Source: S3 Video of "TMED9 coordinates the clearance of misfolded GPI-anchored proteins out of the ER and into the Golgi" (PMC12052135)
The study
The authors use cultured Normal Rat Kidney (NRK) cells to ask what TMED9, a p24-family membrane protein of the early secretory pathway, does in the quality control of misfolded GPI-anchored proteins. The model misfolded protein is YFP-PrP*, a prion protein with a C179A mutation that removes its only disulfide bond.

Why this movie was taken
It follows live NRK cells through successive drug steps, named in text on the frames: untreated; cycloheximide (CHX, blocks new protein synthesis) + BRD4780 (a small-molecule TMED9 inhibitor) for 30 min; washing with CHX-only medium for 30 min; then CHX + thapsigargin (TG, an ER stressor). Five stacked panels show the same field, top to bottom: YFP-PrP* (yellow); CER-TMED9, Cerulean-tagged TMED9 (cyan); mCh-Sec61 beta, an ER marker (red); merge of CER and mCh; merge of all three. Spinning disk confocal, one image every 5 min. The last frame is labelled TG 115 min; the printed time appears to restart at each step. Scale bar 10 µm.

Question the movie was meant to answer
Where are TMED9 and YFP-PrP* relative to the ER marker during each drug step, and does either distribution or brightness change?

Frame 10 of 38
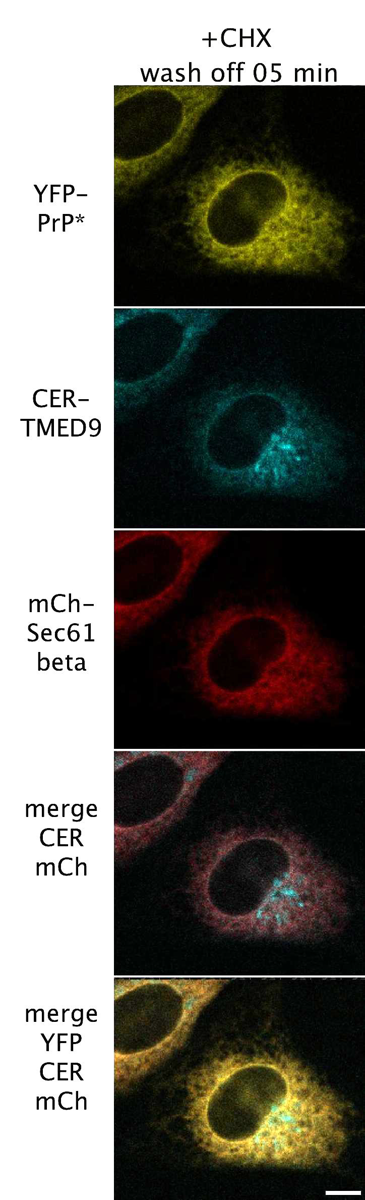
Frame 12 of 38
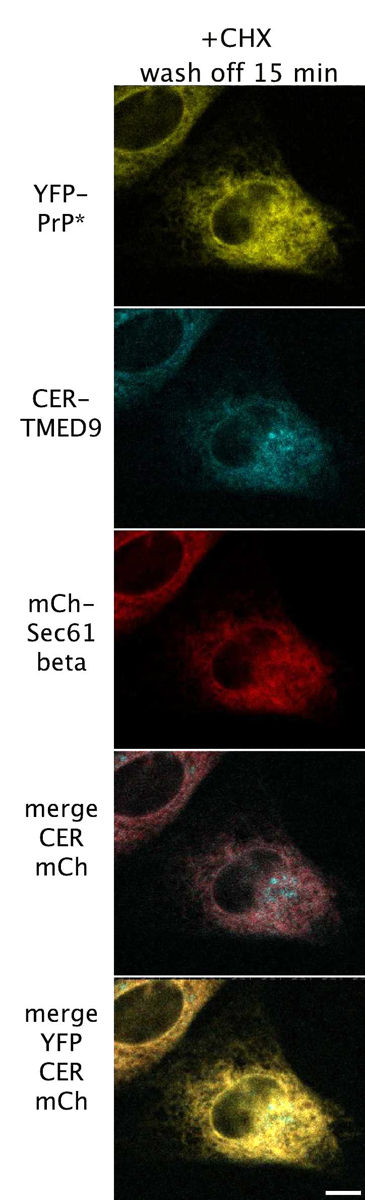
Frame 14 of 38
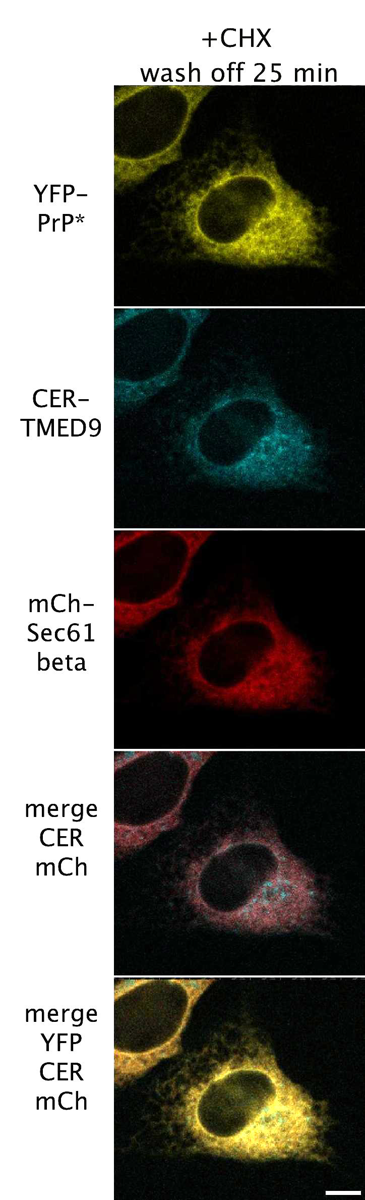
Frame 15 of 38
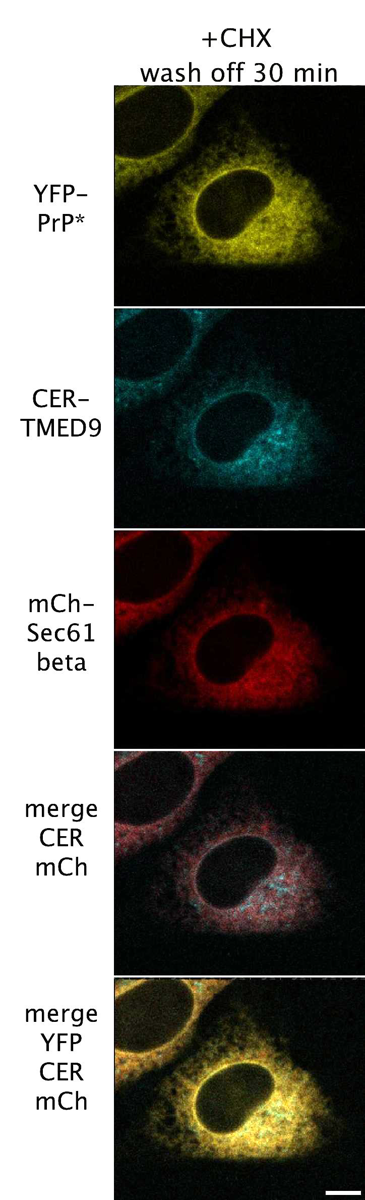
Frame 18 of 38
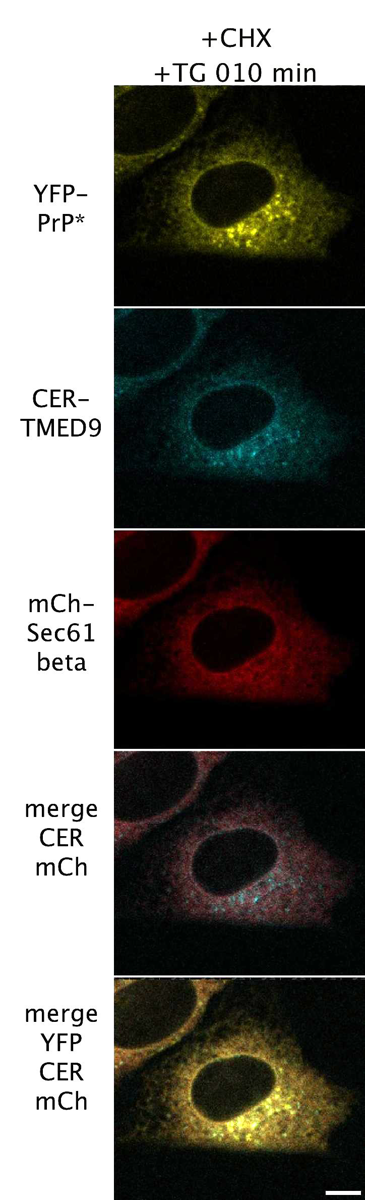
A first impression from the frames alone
TMED9 overshoots into the ER after BRD4780 washout and stays there for two hours. Seen: the TMED9 clumps break up within 5 to 15 min of washout. The clustered share ends near 7% at frame 15, against about 22% in the untreated cell (values from the notes), and is still only about a tenth at TG 115 min. The system therefore does not return to its starting state. Inference: this could be a rebound of COPI retrieval after inhibition, or reduced ER exit because cycloheximide removed new client cargo, so that receptor position reads out cargo load. Caveat: the optical section changed between frames 1 and 15, and cycloheximide was never applied alone first.

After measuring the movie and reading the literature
TMED9 returns to ER; overshoot is not established
In one filmed cell, and less certainly in its half-visible neighbour, bright clumps of the protein TMED9 dissolve within about 15 minutes of washing out its inhibitor, but the movie does not show that the endoplasmic reticulum (ER) ends up with more TMED9 than it had at the start.

TMED9 cycles between the ER and the Golgi. BRD4780 shifts it toward the Golgi, and the source paper reports that washing the drug out lets it return to the ER. The first reader claimed more: that it goes too far and stays there. The evidence is one movie with one complete cell, one partial neighbour and one untreated frame.

The result against the claim comes first. "Overshoot into the ER" depends on Sec61 beta as the reference. With YFP-PrP*, also in the ER before thapsigargin, the clumped share is 0.038 untreated and 0.029 after washout, although the drug-induced rise to 0.235 is still found. ER TMED9 after washout is 4% above the start against Sec61 beta and 27% below it against YFP-PrP*; these references drift apart by 24%. A measure without any ER marker also shows no trough. YFP-PrP* may be slightly concentrated near the nucleus in frame 1, so neither reference is ideal.

The return itself is plain, in 2 of 2 cells. Relative to Sec61 beta, the central cell's share climbs from 0.105 to 0.25 under BRD4780, then drops through 0.087 at 5 min of washout to 0.024 at 15 min and 0.030 at 30 min. It then climbs slowly to about 0.06-0.07, or 55-70% of the untreated value, so it is not static. Frames 10-14 leave the nuclear section and are unreliable, but frames 15-17, matched to frame 1, remain low (0.030-0.037), and misregistration does not explain it.

TMED9 does not abandon the Golgi. When YFP-PrP* fills the Golgi under thapsigargin, TMED9 there is about 1.8 times its nearby level, more than Sec61 beta. In S1, one cell without BRD4780, TMED9 stays strongly in the marked Golgi for 105 min, so thapsigargin is unlikely to cause the low level.

Mechanism is untested. TMED9 exits the ER promptly with cycloheximide present, which argues against an early cargo-depletion effect; a later one remains open because cycloheximide was never imaged alone. A retrieval rebound predicts excess ER TMED9, which was not established; the one washout co-IP shows no excess binding (Fig 7E). Whole-cell TMED9 light falls 5% against Sec61 beta and 28% against YFP-PrP* by the end of washout, so loss or bleaching could contribute.

The paper states the return, and Fig 7A shows this very cell with the reduced patch, without comment. I conclude ordinary return after washout (about 65%), with a possible lasting reduction of the Golgi pool that needs cycloheximide-plus-vehicle controls, z-stacks and more cells.

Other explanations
1. Rebound of COPI retrieval, ER TMED9 above its start. For: lower Golgi share, ER C/Sec61 beta +4%. Against: ER C/YFP -27%; the one washout co-IP has a TMED9 band no stronger than CHX alone (Fig 7E, n=1, by eye; binding is not location). Mechanism untested. About 10%.
2. CHX lowers ER exit by removing cargo. For: CHX is present from frame 2 on and never imaged alone. Against: with CHX present TMED9 still leaves the ER within minutes (frames 2-5), and the discussion cites p24 cycling as independent of cargo. CHX 30 min alone leaves glycoforms as in control (Fig 6A lane 6), but this cannot see a pause in exit. Later effects untested. About 10%.
3. Selective loss or bleaching of Golgi TMED9. For: whole-cell C/Sec61 beta -5%, C/YFP -28%; long BRD4780 degrades endogenous TMED9. Against: summed CER light is nearly constant, 531 -> 492 -> 527 (frames 1, 15, 38; a check, display values, mask area grows). About 10%.
4. Focus and cell spreading only. For: frames 10-14 leave the nuclear section; cell area grows from ~11,000 to ~17,500 px. Against: frames with matched section still differ. About 5% alone, likely contributes.
5. TG causes the lasting low level. Against: the fall is complete before TG; in S1 (1 cell) TMED9 in SiT-marked Golgi is 2.8 -> 3.4x nearby over 105 min of TG. Unlikely. The same rise in S1 suggests that the slow climb in S3 need not be a washout effect.

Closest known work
Nearest: PMC12052135 (source, opened): the same movie; reports exit under BRD4780 and return on washout. Left as new: only whether return stops at, or passes, the starting split, which this movie cannot settle.
PMC11414720 (opened at search terms): TMED9 oligomers favour COPI over COPII, a possible route for retrieval; no washout imaging in the passages returned.
PMC11645142 (opened at search terms): BRD4780 lowers TMED2/9/10 and moves mutant uromodulin forward; chronic dosing, no washout passage.
PMC9888432 (review, opened at search terms): COPI-dependent TMED cycling, BRD4780 destabilising TMED9; no overshoot in passages read.
PMC10916869 (opened at search terms): CER-TMED9 in NRK cells; no BRD4780 washout passage.
PMC7291304 and PMC12153874: abstract openings in search results only.

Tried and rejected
Local-median clump measures: depend on cell thickness and give a different, monotone course, counted as evidence against the trough. Watershed split of the two cells failed for frames 16-25 and was replaced by a fixed dividing line, which clips the neighbour to a few hundred pixels in mid-movie, so the neighbour is weak evidence. Registration in a check reached its search limit and was widened. Focus as the only cause: rejected by frames with matched nuclear section. Saturation: at most ~0.15% of masked pixels, in BRD frames, so BRD peaks may be slightly low. S1 and S3 Golgi contrast were not compared strictly: masks, cells and display differ.

